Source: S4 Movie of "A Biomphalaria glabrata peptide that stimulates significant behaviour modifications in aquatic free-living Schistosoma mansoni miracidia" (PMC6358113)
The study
The authors add water or mucus from snails, fractions of it, or synthetic peptides to free-swimming miracidia (the aquatic larvae of this blood fluke that infect snails), and film and track how they swim.

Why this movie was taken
It tests snail-conditioned water (SCW) from the land snail Theba pisana, which is not a Schistosoma host, for comparison with SCW from the host snail Biomphalaria glabrata. Miracidia (Puerto Rican strain, about 2 h after hatching; about 30 per assay) swim in spring water in a Petri dish. In the assay, 2 µl of test solution is put in the central area. Single panel, inverted light microscope, no fluorescent marker described; the label reads "Theba pisana SCW". The caption says the movie is after addition and plays at 4x speed. The camera recorded 25 frames per second for 1 min before and 1 min after addition; the stated field of view is 2.5 × 1.875 mm. No clock or scale bar is visible in the two frames seen. The paper does not identify the red object or the long dark thread.

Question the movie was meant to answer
How do S. mansoni miracidia swim after Theba pisana SCW is added, and does their movement or their presence in the field change over time?

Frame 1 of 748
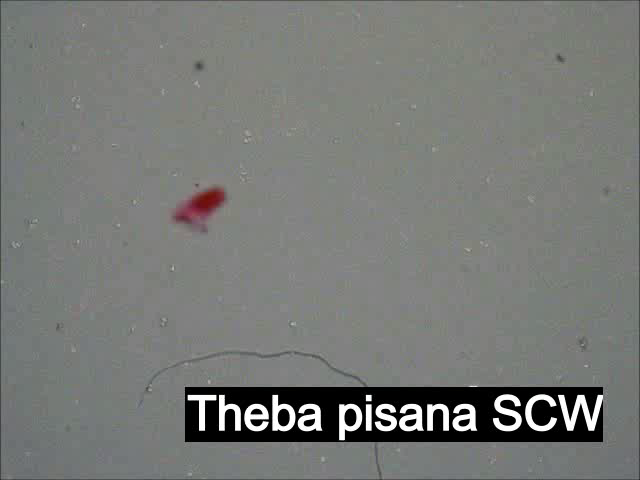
Schistosoma mansoni miracidia are non-feeding, ciliated larvae about 0.15 mm long that live on stored glycogen and have only hours to find a snail (about 12 on average, PMC6744689). Beating cilia on their epidermal plates drive them at roughly 2 mm per second, while muscles bend the body to steer and sensory endings, concentrated toward the anterior, sample the water. Snail cues make miracidia turn more often and more sharply, so that they accumulate where the cue is strongest (PMC12236672). The experiment asks whether molecules released by Theba pisana, a land snail that cannot host this parasite, evoke any such response.

The caption places the movie after addition, but 748 frames at 25 per second and 4x speed make about two minutes, which fits one minute before and one minute after. The larvae may therefore still be in plain spring water here. No miracidium is visible at this moment; at this scale one should be a translucent oval about a fifteenth of the field wide. The small bright specks are too small to be whole larvae. The red object is out of focus, and a similar mark lies in the same paper's Oncomelania assay, so it is probably a reference mark on the dish; the long thread is unidentified. One empty frame says nothing about attraction or repulsion. The informative evidence will be how often larvae enter, how sharply they turn and how long they stay.

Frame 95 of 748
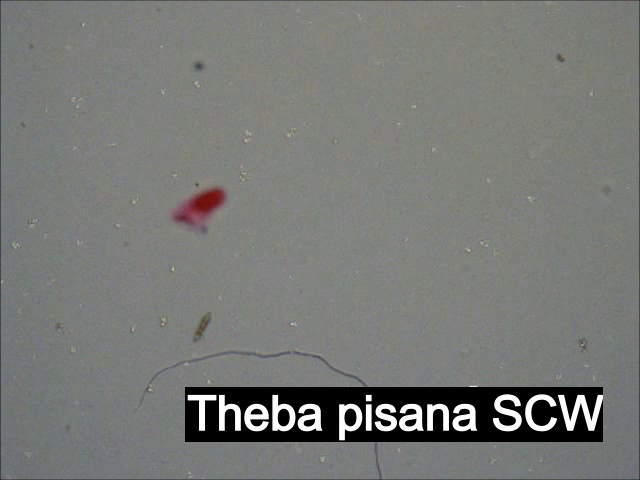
Miracidia are now swimming through the field in short, repeated crossings. Three complete crossings occur, beginning about 5, 9 and 12 seconds of real time into the movie, and a fourth larva lies between the red object and the thread at the end. Each crossing takes roughly 1 to 1.6 seconds at about 1 to 1.8 mm per second, while the red object, thread and specks stay put, so the larvae are swimming by their own cilia rather than drifting. The bodies measure about 0.14 by 0.045 mm, as expected for a miracidium; they are darker, more granular and narrower than the translucent oval I predicted, probably because muscles hold the body extended during swimming.

The first larva leaves close to where the second enters about two seconds later, and the second leaves near where the third enters, so one larva looping back could account for all three. The fourth enters from the side opposite to where the third left, too soon for a swim back through the field to have gone unseen, so it is probably a different animal. The crossings are open curves with no tight circling, so they fit ordinary searching, and no larva lingers.

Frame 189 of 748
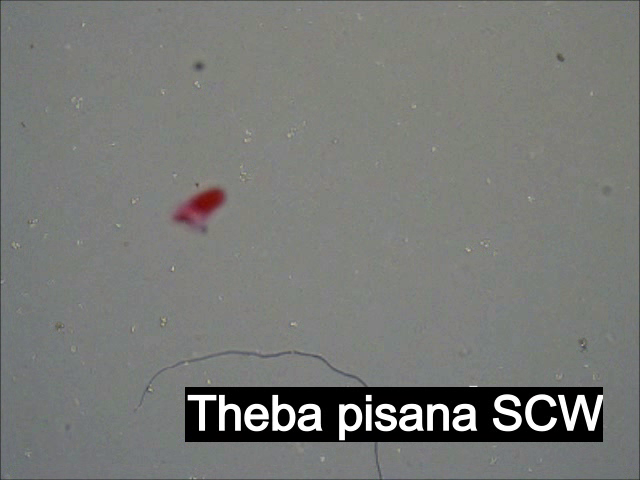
The miracidium between the red object and the thread swims on, passing the red object and curving through a wide arc to leave on the far side about one second later. It covers about 0.6 mm in each 0.3 seconds, or 1.8 to 1.9 mm per second, close to typical cruising speed, while the specks, thread and red object hold position. Ciliary thrust with a gentle, sustained body bend would give such a path.

No larva then enters for the rest of this stretch, about 14 seconds of real time. The earlier crossings therefore came as a cluster, either because one larva was looping nearby or because a few happened to pass together. Such clustering means that both a run of visits and a gap of many seconds can arise without any change in the larvae's behaviour, so this empty spell shows neither repulsion nor loss of interest.

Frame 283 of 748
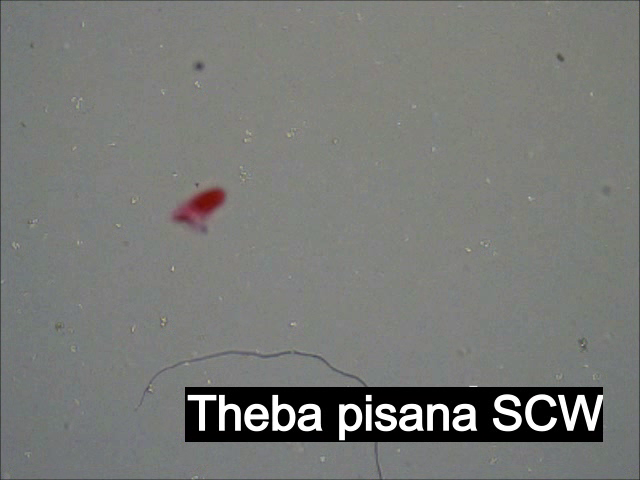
No miracidium enters the field over this stretch, which extends the empty spell to nearly 30 seconds of real time after four crossings in the first 16. Larvae occupy the field in about an eighth of the moments sampled so far, all within that early cluster. Sparse, bunched visits are therefore what free searching looks like in this dish, and absence here does not show avoidance.

No larva lies stalled on the bottom either. The small dark bodies that stay put are well under larval length, so nothing here suggests paralysis. The unmoving specks and thread indicate little flow near the bottom, so a larva crossing this field would be moved mainly by its own cilia.

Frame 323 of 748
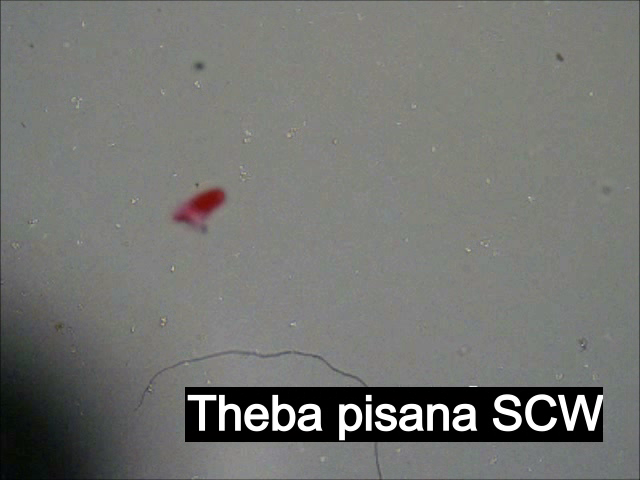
The miracidia have probably not met the Theba molecules yet: a large, soft-edged dark shape has just come in, probably a pipette tip held out of focus above the dish to deliver the snail water. It first shows on the far side from the end of the thread and has swept across to the other side within about 0.3 seconds; it is far too large to be a larva. At 25 frames per second and 4x speed this moment falls at about 52 seconds, close to the end of a one-minute recording before addition.

The caption's "after addition" leaves this uncertain, but the larval crossings seen so far then probably show spontaneous searching in spring water.

No larva enters over this stretch, so the field has now been empty for about 34 seconds and sparse, clustered occupancy is probably the baseline. The specks and thread have not shifted, so there is no sign here of flow from a released drop.

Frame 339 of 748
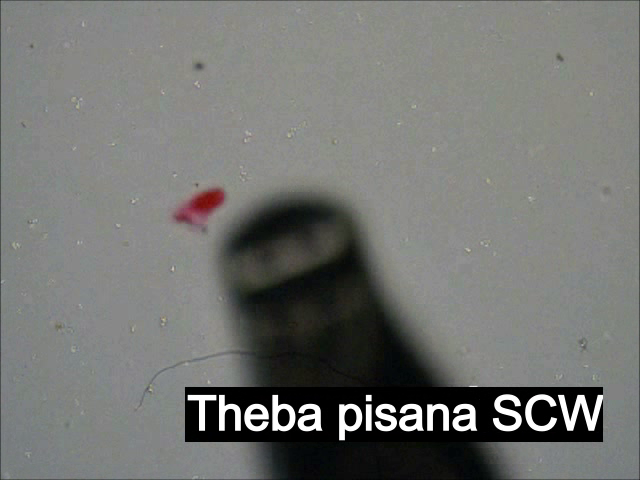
The miracidia are probably about to meet the Theba molecules: the dark shape is now clearly a pipette tip, about 0.5 mm across, which supports reading the earlier minute as a spring-water baseline. The tip withdraws, enters briefly and withdraws again, then returns, sweeps past the red object and settles beside it, its rim sharpening as it probably descends toward the focal plane. Release itself is not visible; the specks and thread hold position, so no strong flow reaches the bottom.

A 2 µl drop would form a sphere about 1.6 mm wide, much of this field. Small peptides diffuse only a few tenths of a millimetre in a minute, so larvae would meet the cue mainly by swimming into the drop or by its initial mixing.

No larva is identifiable, although the tip hides part of the field. The brief overall brightening is a lighting or exposure change, not a response. Visits after the tip withdraws are the ones to compare with the baseline.

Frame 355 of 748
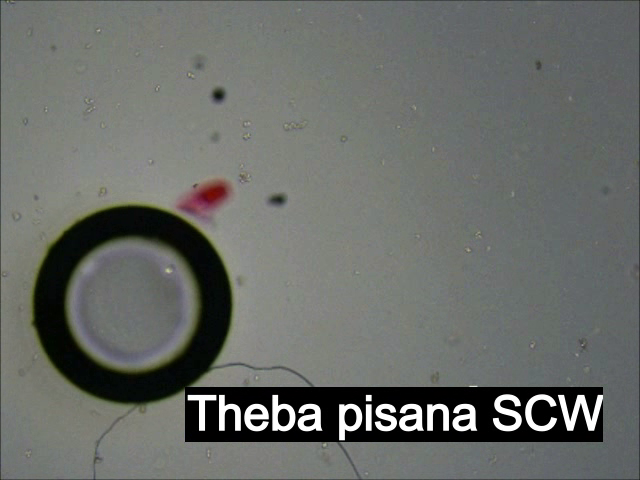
The miracidia's water has now probably received the Theba molecules, because the pipette tip is gone and a dark-rimmed air bubble about 0.8 mm across lies beside the red object, the usual sign of air expelled with a drop. The clear snail water itself cannot be seen. The thread has been bent and moved while many bottom specks nearly keep their places, so delivery stirred the water unevenly and probably carried the molecules faster than diffusion would.

No miracidium is identifiable. The new dark oval near the red object is about 0.07 mm long, half the larval length measured earlier. It creeps slowly in the same direction as the bubble, at a few hundredths of a millimetre per second, so it is probably drifting debris, though a contracted larva cannot be excluded.

The response period probably starts here, but larvae may also react to the disturbance, and the bubble could hide one. An early change in visits would not by itself show a chemical effect.

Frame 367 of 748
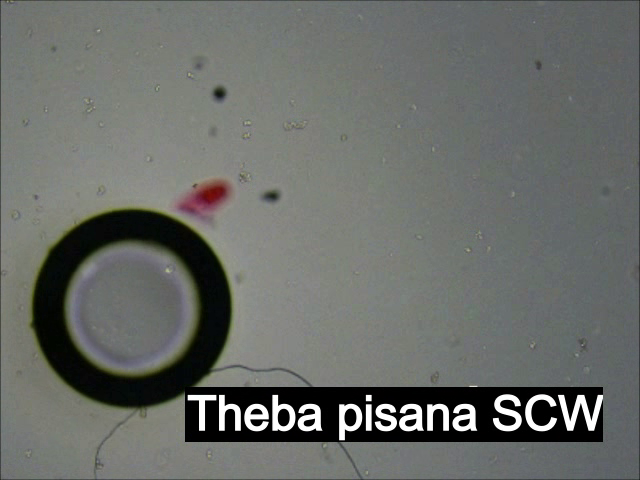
No miracidium has visibly come to the newly delivered Theba water. This stretch covers only about two seconds of real time, too little to separate indifference or avoidance from the sparse visits seen before delivery.

The dark oval still moves without shape change or turning, at about 0.015 mm per second, over a hundred times slower than a typical swimming miracidium. It now drifts away from the thread while the bubble creeps toward it, so the shared direction in my earlier note does not hold here. A fainter particle nearby drifts roughly the same way as the oval, which still favours passive debris in weak residual flow over a contracted larva.

Most bottom specks hold still, so the stirring has probably largely died away near the bottom. Small peptides would diffuse only about 0.03 mm in this time, so larvae will probably meet the cue mainly by swimming into the patch already laid down, whose edges cannot be seen.

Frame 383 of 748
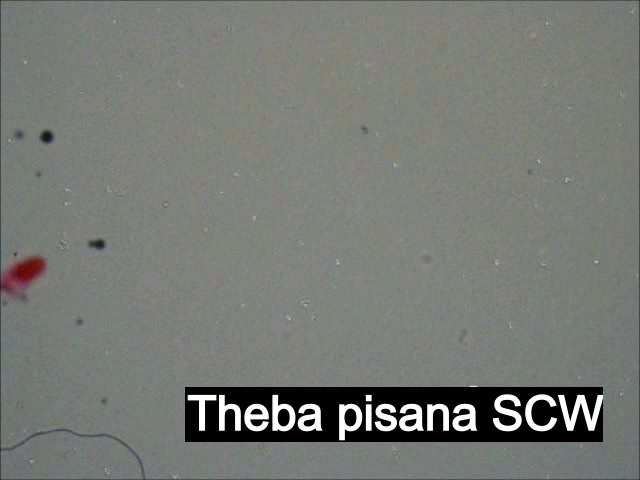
No miracidium is identifiable, so there is still no visible response to the Theba water, though the larvae's surroundings have been disturbed again. Specks, thread and bubble first shift together by about 0.75 mm, so the dish or viewing area was moved, probably to take the bubble out of view. Once the bottom has nearly stopped, the bubble disappears within about half a second of real time, probably by bursting, although the rupture is not resolved.

The dark oval and a particle nearer the bubble then jump roughly 0.07 and 0.12 mm away from where it lay, while the bottom specks barely move. Both are probably suspended above the bottom and pushed by water, which strengthens the case that the oval is debris rather than a contracted larva.

This flow probably spread the snail molecules further. Only about 60% of the baseline area remains in view, so later visits are a weaker comparison, and larvae could be reacting to stirring.

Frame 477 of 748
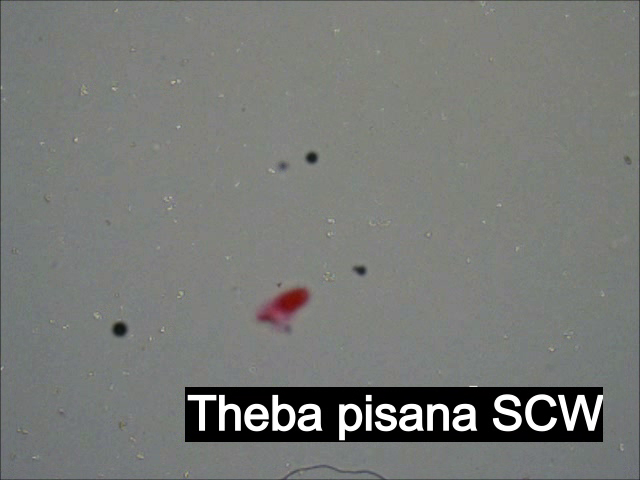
One miracidium visits the delivery area and leaves again about 20 seconds of real time after the Theba water probably went in. It appears near a corner of the field, about 0.7 mm from the red object, with its body slightly bent, and a third of a second later it is about 0.5 mm further on and close to the border; it is gone at the next moment sampled. Its length, about 0.14 mm, and its speed, about 1.6 mm per second, are within the range of the crossings seen before delivery. This larva is therefore neither paralysed nor visibly slowed, and it does not turn back to circle near the source, although it may have passed outside the treated patch.

The 20 seconds before this visit brought no identifiable larva, but before delivery a gap of about 34 seconds also occurred, so the wait is not evidence of avoidance.

Early on, the red object, thread and bottom specks shift together by about 1 mm, so the dish or viewing area was moved again and the view does not match the baseline exactly. After that, the dark oval moves no more than about 0.02 mm, so the push from the lost bubble has largely died away. The isolated round bodies, about 0.05 to 0.06 mm across, stay put and are too small to be typical larvae. With the water this quiet, contact with the cue probably depends on larvae swimming into the patch.

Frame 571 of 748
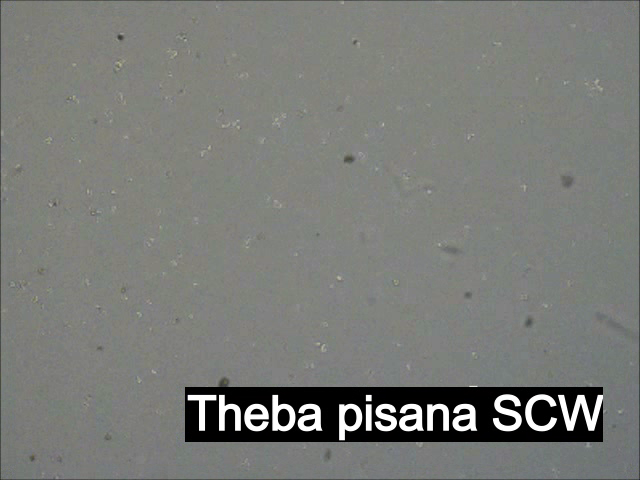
A second miracidium passes near the delivery site, about 25 seconds of real time after the Theba water probably went in, and again does not stay. Its extended body, about 0.145 mm long, cuts a corner of the field along its own axis and is gone within a second. It moves only about 0.12 mm in 0.3 seconds, roughly 0.4 mm per second, slower than any crossing before delivery. It is slightly out of focus, so part of its motion may be toward or away from the bottom, and a single slow larva does not show an effect of the snail molecules.

No larva gathers or circles for as long as the view stays here, about 35 seconds from delivery. Two visits in that time, against four in the 51 seconds before, are similar rates for so few animals, so host-style retention remains unsupported and avoidance is not shown either. The dark oval and round bodies hold still while the view is steady, as inert debris would.

The view then moves to another part of the dish, where the familiar landmarks are missing. A blurred, elongated body about 0.08 to 0.1 mm long might be an out-of-focus larva, but one still moment cannot show swimming. The longer strip cut off by the field edge is unidentified. Larvae here may not have met the snail water.

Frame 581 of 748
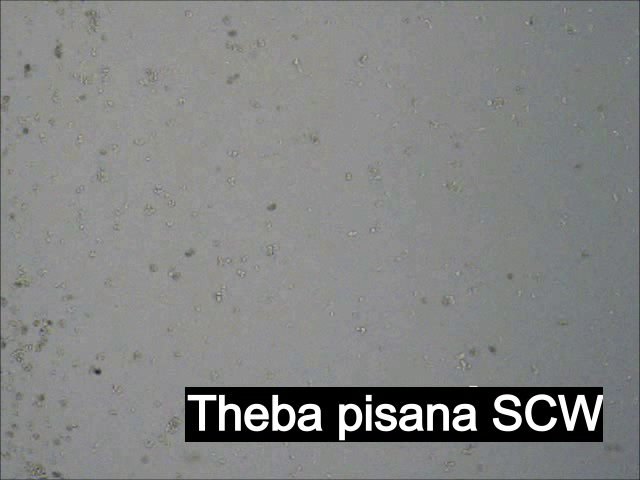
At least one miracidium is probably alive and swimming at a place away from the original delivery site, roughly 38 seconds of real time after the Theba water probably went in. A dark, rounded body with a smaller lobe behind it travels about 0.17 to 0.23 mm per third of a second on a nearly straight path, even while the surrounding specks hold still, so it is propelling itself, probably by ciliary beating. It appears only about 0.07 to 0.08 mm long, half the length of the larvae seen earlier, so it may be a contracted or tilted miracidium, though another small ciliate cannot be excluded. Its apparent speed, about 0.5 to 0.7 mm per second, is below the larval crossings before delivery, but tilt or contraction could explain that without a chemical effect.

The blurred elongated body I suggested as a larva now shifts with the bottom landmarks, so it is probably debris.

The view then jumps to a more debris-rich area with no identifiable larva, so the observer, not the larva, ended this sighting. Since its distance from the snail water is unknown, straight swimming here shows neither avoidance nor indifference.

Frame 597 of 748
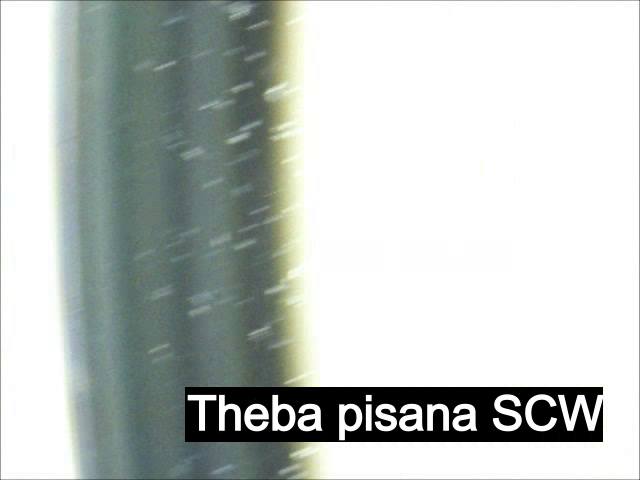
No miracidium can be identified during this search toward the dish margin, roughly 41 seconds of real time after the Theba water probably went in. The bottom becomes crowded with small granular bodies before the dark curved edge, probably the dish wall or the steep rim of the water, comes into view. A bent fibre about 0.6 mm long keeps its shape and shifts together with these bodies, as inert material carried by the moving dish or viewing area would. The final parallel streaks are motion blur, not larvae swimming in formation.

This strip shows no sign that larvae have gathered at the periphery after leaving the snail water. The look lasts less than three seconds, however, and the shadow followed by overexposure would hide a larva. In other work, S. mansoni miracidia tend to swim upward and toward light, so many could also be above this bottom focal plane. The margin therefore supports neither dispersal nor avoidance.

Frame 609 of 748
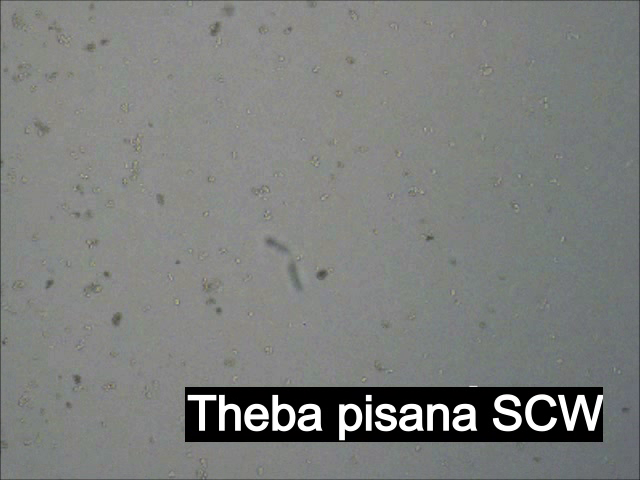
At least one miracidium is probably alive and swimming just inside the dish margin, about 42 seconds of real time after the Theba water probably went in. As the view leaves the edge, a slender, blurred body about 0.12 mm long appears; a third of a second later it is missing from where it should lie relative to the debris, as expected of a ciliated swimmer. A second blurred body, about 0.1 mm long, leaves view with the moving field and cannot be tested. About a second after the first sighting, a dark, granular body of larval length appears briefly; it could be the same larva, another one or debris.

The two narrow, larva-length pieces that remain keep their arrangement with the neighbouring speck, so they are probably debris.

This weakens my last note's impression of a larva-free margin. However, larvae may already have been here before delivery, so one or a few sightings do not show avoidance of Theba molecules.

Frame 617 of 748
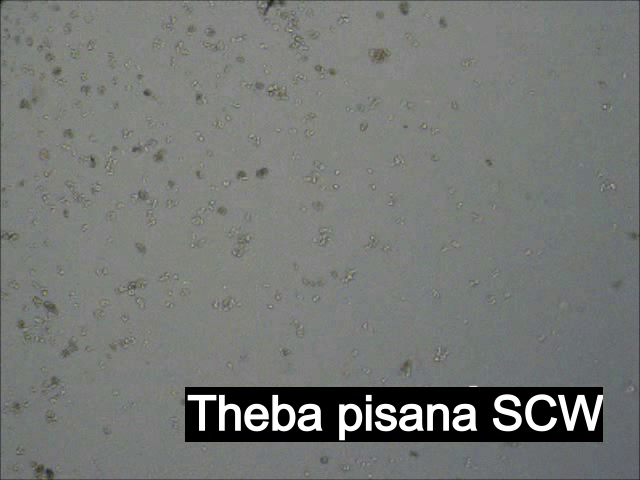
No miracidium can be identified as the search returns briefly to the probable dish wall and then moves inward, about 44 seconds of real time after the Theba water probably went in. Once the view settles, the scattered bodies keep the same positions over the last 0.16 seconds, in which a larva swimming at 2 mm per second would cover about 0.3 mm. None there shows such swimming, though a slow or paused larva could escape so short a test.

The largest complete body, a rounded granular cluster about 0.08 mm across, stays put and is probably debris. Miracidia are commonly hatched from eggs extracted from blended livers of infected mice (PMC6744689), so some of this material may be liver cells and tissue fragments. Debris settled at the margin says nothing about where larvae prefer to swim.

The possible swimmer in my last note is not seen again. With only 1.3 seconds sampled in shifting places, this supports neither avoidance nor indifference.

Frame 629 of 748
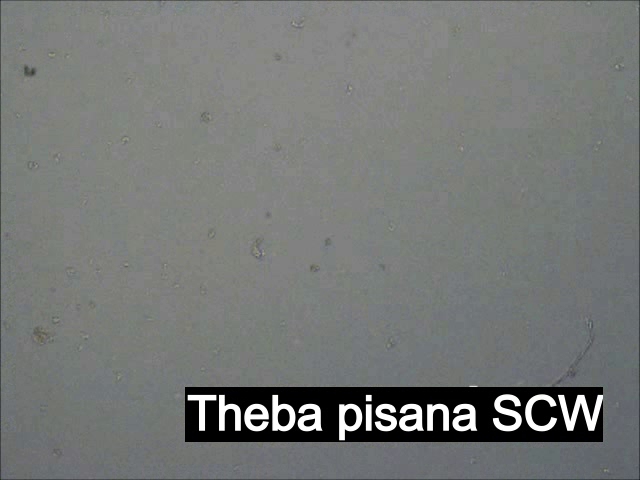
No miracidium can be identified here, about 44 to 46 seconds of real time after the Theba water probably went in. As the search leaves the margin, a curved, blurred body roughly 0.25 mm long comes into view, but it is the same pair of narrow pieces, with the same dark speck at one end, that I judged to be debris earlier. It has kept its shape and its arrangement for about two seconds, which no swimming larva would do.

The search then returns to the probable dish wall and moves inward again. The granular debris forms a band roughly 0.5 to 1 mm inside the wall, probably where swirling water let it settle; a small dark rod keeps its place within it. No larva is identifiable in the band, the clearer strip beside the wall or the sparse area reached last, where the thin curved strand looks like a fibre. These looks last under two seconds in total, so they still cannot separate avoidance from ordinary dispersal.

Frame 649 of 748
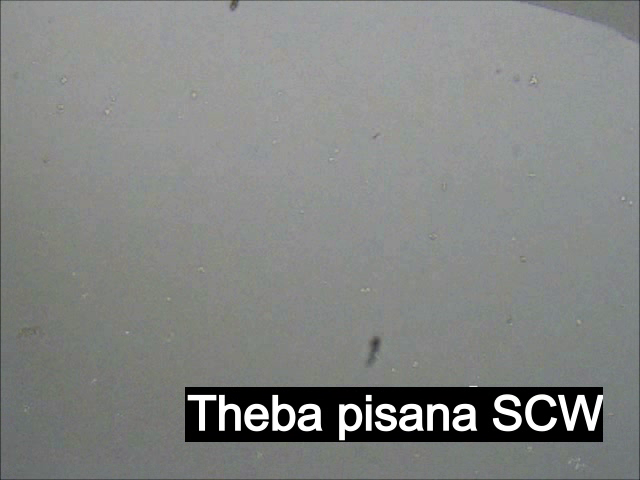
A miracidium may be present near the edge, about 49 seconds of real time after the Theba water probably went in, but neither candidate can be tested yet. A curved edge, probably the dish wall or the limit of the water, comes back into view at the last moment. Close to it, a narrow brownish body is mostly cut off by the field border; what shows has the width and granular look of the earlier larvae. Farther from the edge, a second dark body about 0.12 mm long is blurred while nearby bottom specks stay crisp. Its ragged, uneven outline and lack of a granular brown interior fit suspended debris better than a larva, though one sighting cannot decide.

Before this, the sparse inner area shows only specks and small, soft-edged dark bodies well under larval length. The curved strand keeps its shape as the view shifts, which supports my reading of it as a fibre.

Even if one of these bodies is a larva, its presence near the edge would not show that Theba molecules drove it outward, because the margin was never surveyed before delivery.

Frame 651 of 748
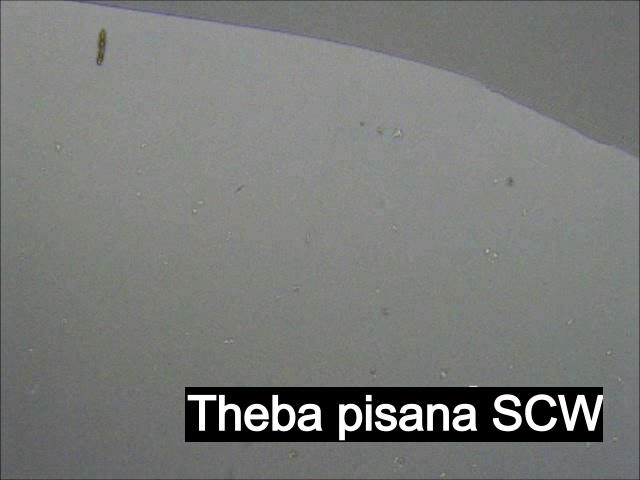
A miracidium may be resting just inside the edge. The body that was cut off before is now whole: about 0.14 mm long, 0.03 to 0.04 mm wide, granular and brownish, like the larvae that crossed the field before delivery. Its inner end keeps its place relative to the specks to within about 0.01 mm in this 0.3-second step, in which a larva swimming at 2 mm per second would have covered about 0.6 mm. It is therefore either a larva that has stopped or a piece of debris of the same size; its colour and texture favour a larva, but no movement is seen yet.

The other dark, blurred body cannot be checked: moving it with the neighbouring specks would place it entirely behind the label.

The thin, irregular, kinked boundary could be the water's edge rather than the dish wall; no larvae are seen gathered along it.

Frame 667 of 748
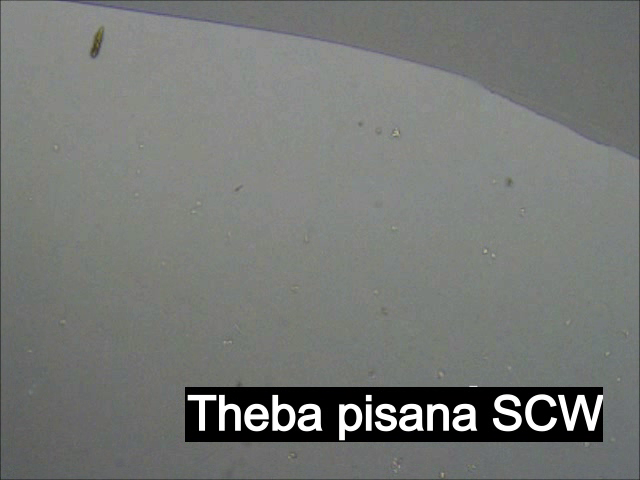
Two miracidia are probably alive near the edge, about 52 seconds of real time after the Theba water probably went in. One larva, about 0.14 mm long, enters beside the label and swims toward the edge at roughly 1.3 to 1.7 mm per second, veering on the way, while the specks hold still. Less than half a millimetre from the edge its body is bent into a hook, and a third of a second later it is straight again and about 0.45 mm farther from the edge, before it is lost, probably behind the label. It has turned back on its path without a long pause: cilia kept up the thrust while muscles on one side shortened to swing it round.

The body near the edge also behaves like a larva. Over about two seconds it rotates by about 20 degrees and shortens from about 0.16 to 0.13 mm, while its centre drifts only about 0.03 mm. Debris would hardly change length in still water, so this is probably a larva that has stopped swimming but is still contracting its body wall.

The dark tip that shows at the label lies where the blurred dark body should be, so it is probably that body and not the larva. Whether snail molecules reached here is unknown. Turning back from a boundary and pausing may both be ordinary searching, so neither attraction nor avoidance is shown.

